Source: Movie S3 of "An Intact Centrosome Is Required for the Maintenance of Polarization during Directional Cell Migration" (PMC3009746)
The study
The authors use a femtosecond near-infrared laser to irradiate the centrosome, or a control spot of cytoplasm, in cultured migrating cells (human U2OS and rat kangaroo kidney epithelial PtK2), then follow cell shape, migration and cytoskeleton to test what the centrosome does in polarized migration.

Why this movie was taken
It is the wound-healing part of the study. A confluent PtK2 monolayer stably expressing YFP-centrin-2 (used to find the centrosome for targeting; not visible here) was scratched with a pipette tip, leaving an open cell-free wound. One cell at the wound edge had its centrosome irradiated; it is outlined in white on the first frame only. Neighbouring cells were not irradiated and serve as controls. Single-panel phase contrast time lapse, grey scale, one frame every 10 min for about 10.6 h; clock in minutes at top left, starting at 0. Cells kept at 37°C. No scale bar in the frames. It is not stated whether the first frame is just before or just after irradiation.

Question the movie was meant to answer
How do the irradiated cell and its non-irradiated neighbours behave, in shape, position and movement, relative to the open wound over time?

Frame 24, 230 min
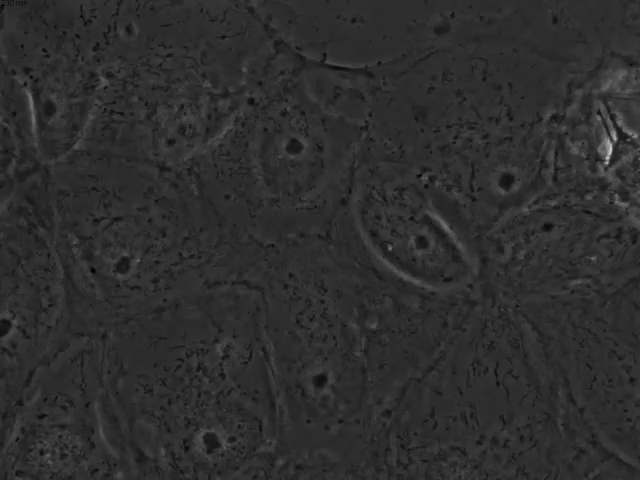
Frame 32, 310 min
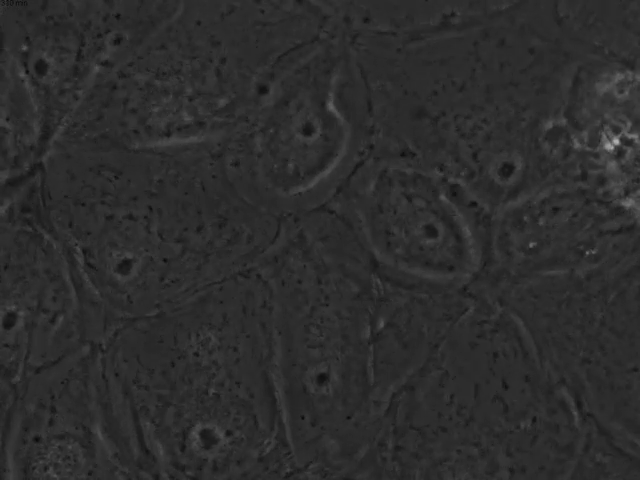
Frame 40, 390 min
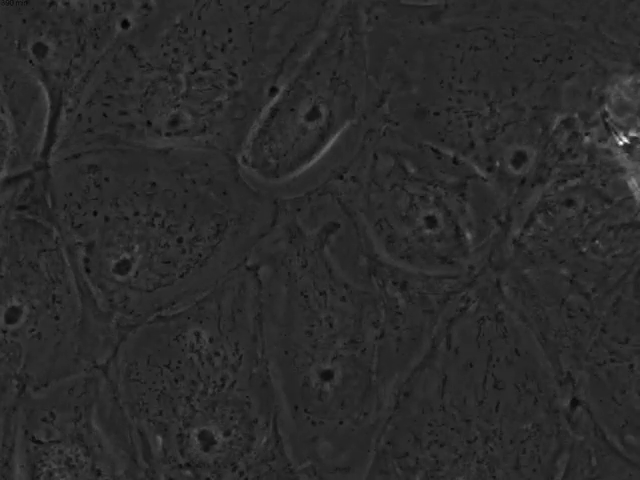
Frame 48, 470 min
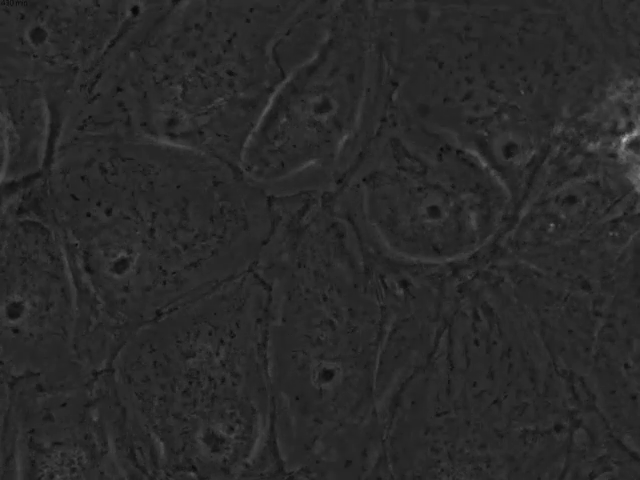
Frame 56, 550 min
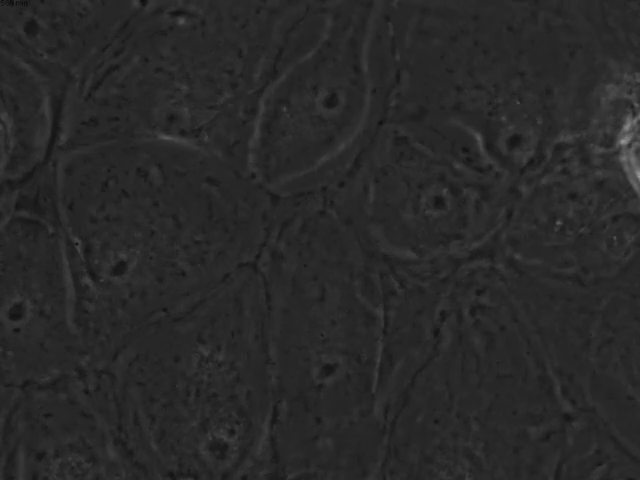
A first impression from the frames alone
After losing the edge, the irradiated cell moves almost as one unit with its flanking neighbour and no more slowly than an untreated second-row cell. Seen in frames: from about 160 to 610 min the nuclei of the irradiated and flanking cells keep nearly the same spacing and direction from each other while both move wound-ward and slightly along the sheet. By eye, the untreated nucleus just behind the flanking cell gains less wound-ward ground than the irradiated one. The narrow neighbour's nucleus instead pulls away from the irradiated one until about 300 min, and the separation changes much less afterwards. Inference: the lag may mainly reflect being displaced from first to second row by about 110 min. The later movement may be carriage through junctions, or normal follower-cell motion. The better control for the late phase is the local second row, which the notes did not use (the other rear-row cells hardly move). The loss of the edge position itself is then what needs a centrosome explanation.

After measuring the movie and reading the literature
Irradiated cell keeps pace but isn't towed rigidly
In one wound-healing movie, the single centrosome-irradiated cell later advanced about as far as its flanking neighbour and at least as far as four untreated cells behind the edge, but not in step with that neighbour, and it had already fallen behind one of those untreated cells before it lost the wound edge.

What cannot be tested comes first. There is one irradiated cell, no sham-irradiated edge cell, no second wound movie and no junction cutting. Cause and mechanism are therefore untested; only movement was measured.

The claim is that the irradiated cell later travels almost as one unit with its flanking neighbour, no slower than an untreated rear cell, and that its lag may come from demotion to the second row. I tracked eight nuclei (overlays).

The net match is real. From frame 17 to 62 the irradiated nucleus gained 53 px and the flanking one 59. Their separation vector changed least of 28 pairs, and ranked first to fourth in all 12 windows starting at frames 17-32. Only 2 of 27 other pairs kept a smaller range of separation. Slow coupling is therefore possible.

'One unit' is not supported. Separation wanders over 15 px; after detrending, 9 of 27 pairs are steadier. Step correlation is 0.16, not above chance, and 14 of 27 pairs are higher. Counted from edge loss at frame 12, the irradiated cell gains 55 px against the flanking cell's 73.

'No slower than an untreated rear cell' holds over the whole period from edge loss: 55 px against 52, 16, 3 and 0 for four rear cells. It depends on the window. Against the fastest rear cell it was slower until frame 40 (35 v 46) and caught up when that cell nearly stopped.

The proposed cause of the lag is partly wrong in timing. During 0-110 min, drift removed, the irradiated nucleus gained about 4 px while the untreated cell behind the flanking cell, not at the edge, gained about 30. That lag came before demotion. But two other rear cells gained 2 and 0 px, and one untreated edge neighbour about 3, so irradiation need not be the cause. Lamellae from both sides closed over the irradiated front by frames 10-14.

The paper shows this cell to 4.5 h (Fig 4) and PtK2 rates at 30 and 120 min (Fig 5), with a non-significant slowing (p=0.16, 0.36). I found no row-matched or late analysis. Continued advance is expected from work on impaired edge rows, shared forces in sheets and motile acentrosomal cells.

I conclude ordinary follower-like motion in this one cell, with rigid carriage rejected, slow coupling open, and an edge-specific centrosome role neither shown nor excluded. After about frame 24 absolute speeds lack a substrate reference, and nuclear outlines were not tracked.

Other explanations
1. Slow mechanical carriage by the flanking cell through junctions, about 0.2. For: net displacements match over many windows from frame 17 (rank 1-4 of 28), and only 2 of 27 pairs keep a smaller separation range. Against: weak step correlation (0.16, p=0.14; 14 of 27 pairs higher), middling detrended stability, and no lag from -7 to +8 frames above 0.32. The exception, 0.49 at -8 frames, is at the end of 17 lags tried and has the irradiated cell leading, opposite to towing. Rigid carriage is rejected; slow elastic coupling is not.

2. Irradiation slowed the cell throughout and late equality reflects a stalling control, about 0.12. For: slower than the behind cell at frames 12-40 (35 v 46) and early (4 v 30). Against: 29 v 13 px after frame 32, and 3 of 4 rear cells move far less.

3. Artefact of drift or nucleolus movement inside nuclei, about 0.08. For: no substrate reference after about frame 24; a few px of nucleolar motion would lower step correlations. Against: pair distances ignore drift; other pairs still correlate (0.54, 0.52). Nuclear outlines were not tracked.

4. Edge geometry alone: neighbours' lamellae close over a concave stretch. Compatible with the best explanation and not separable with one cell.

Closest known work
Nearest opened: PMC3009746 (source; passages and Figs 4-8, 10, S1). Same: edge loss and slower trend over 2 h, in this very cell. Left as new: only the description of this one cell's later, row-matched movement and its timing.

- PMC3053312 (passages opened): a model, and a summary of experiments in which Rac inhibition in one row of MDCK edge cells does not stall closure; velocities correlate over about 100-200 um. Same idea: impaired edge cells need not stop a sheet. Differs: whole row, other perturbation.
- PMC6110746 (passages opened): forces correlate over about 160-170 um in MDCK and HaCaT sheets, so co-movement of neighbours about 22 um apart is expected. No centrosome work.
- PMC6369537 (passages opened): RPE1 cells lacking centrosomes have longer paths and less persistence. Same: motility survives centrosome loss. Differs: all cells affected, genetically.
- Farooqui and Fenteany 2005 and Petitjean 2010 were seen only as references in a check, not opened.

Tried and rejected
- Rigid-unit test: step correlation and detrended SD did not single out the pair (14 of 27 pairs more correlated, 9 of 27 steadier). The same test picks out flanking-behind (0.54) and irradiated-left-rear (0.52), so it can detect co-movement.
- Lagged towing: lags of -8 to +8 frames; no positive lag above 0.20; 0.49 at -8 not taken as evidence (17 lags tried, wrong sign for towing).
- My first statement that the pair's separation fluctuates as much as or more than others was too strong: it is middling after detrending, and third smallest in raw range.
- Phase correlation for drift: contaminated by cell motion; debris templates used.
- Faint spot at (420,112) as substrate mark: does not move with debris, probably optical.
- Flanking nucleus before frame 9: obscured, match falls to 0.53, discarded.
- S1 and S2 as replicates: no wound sheet.

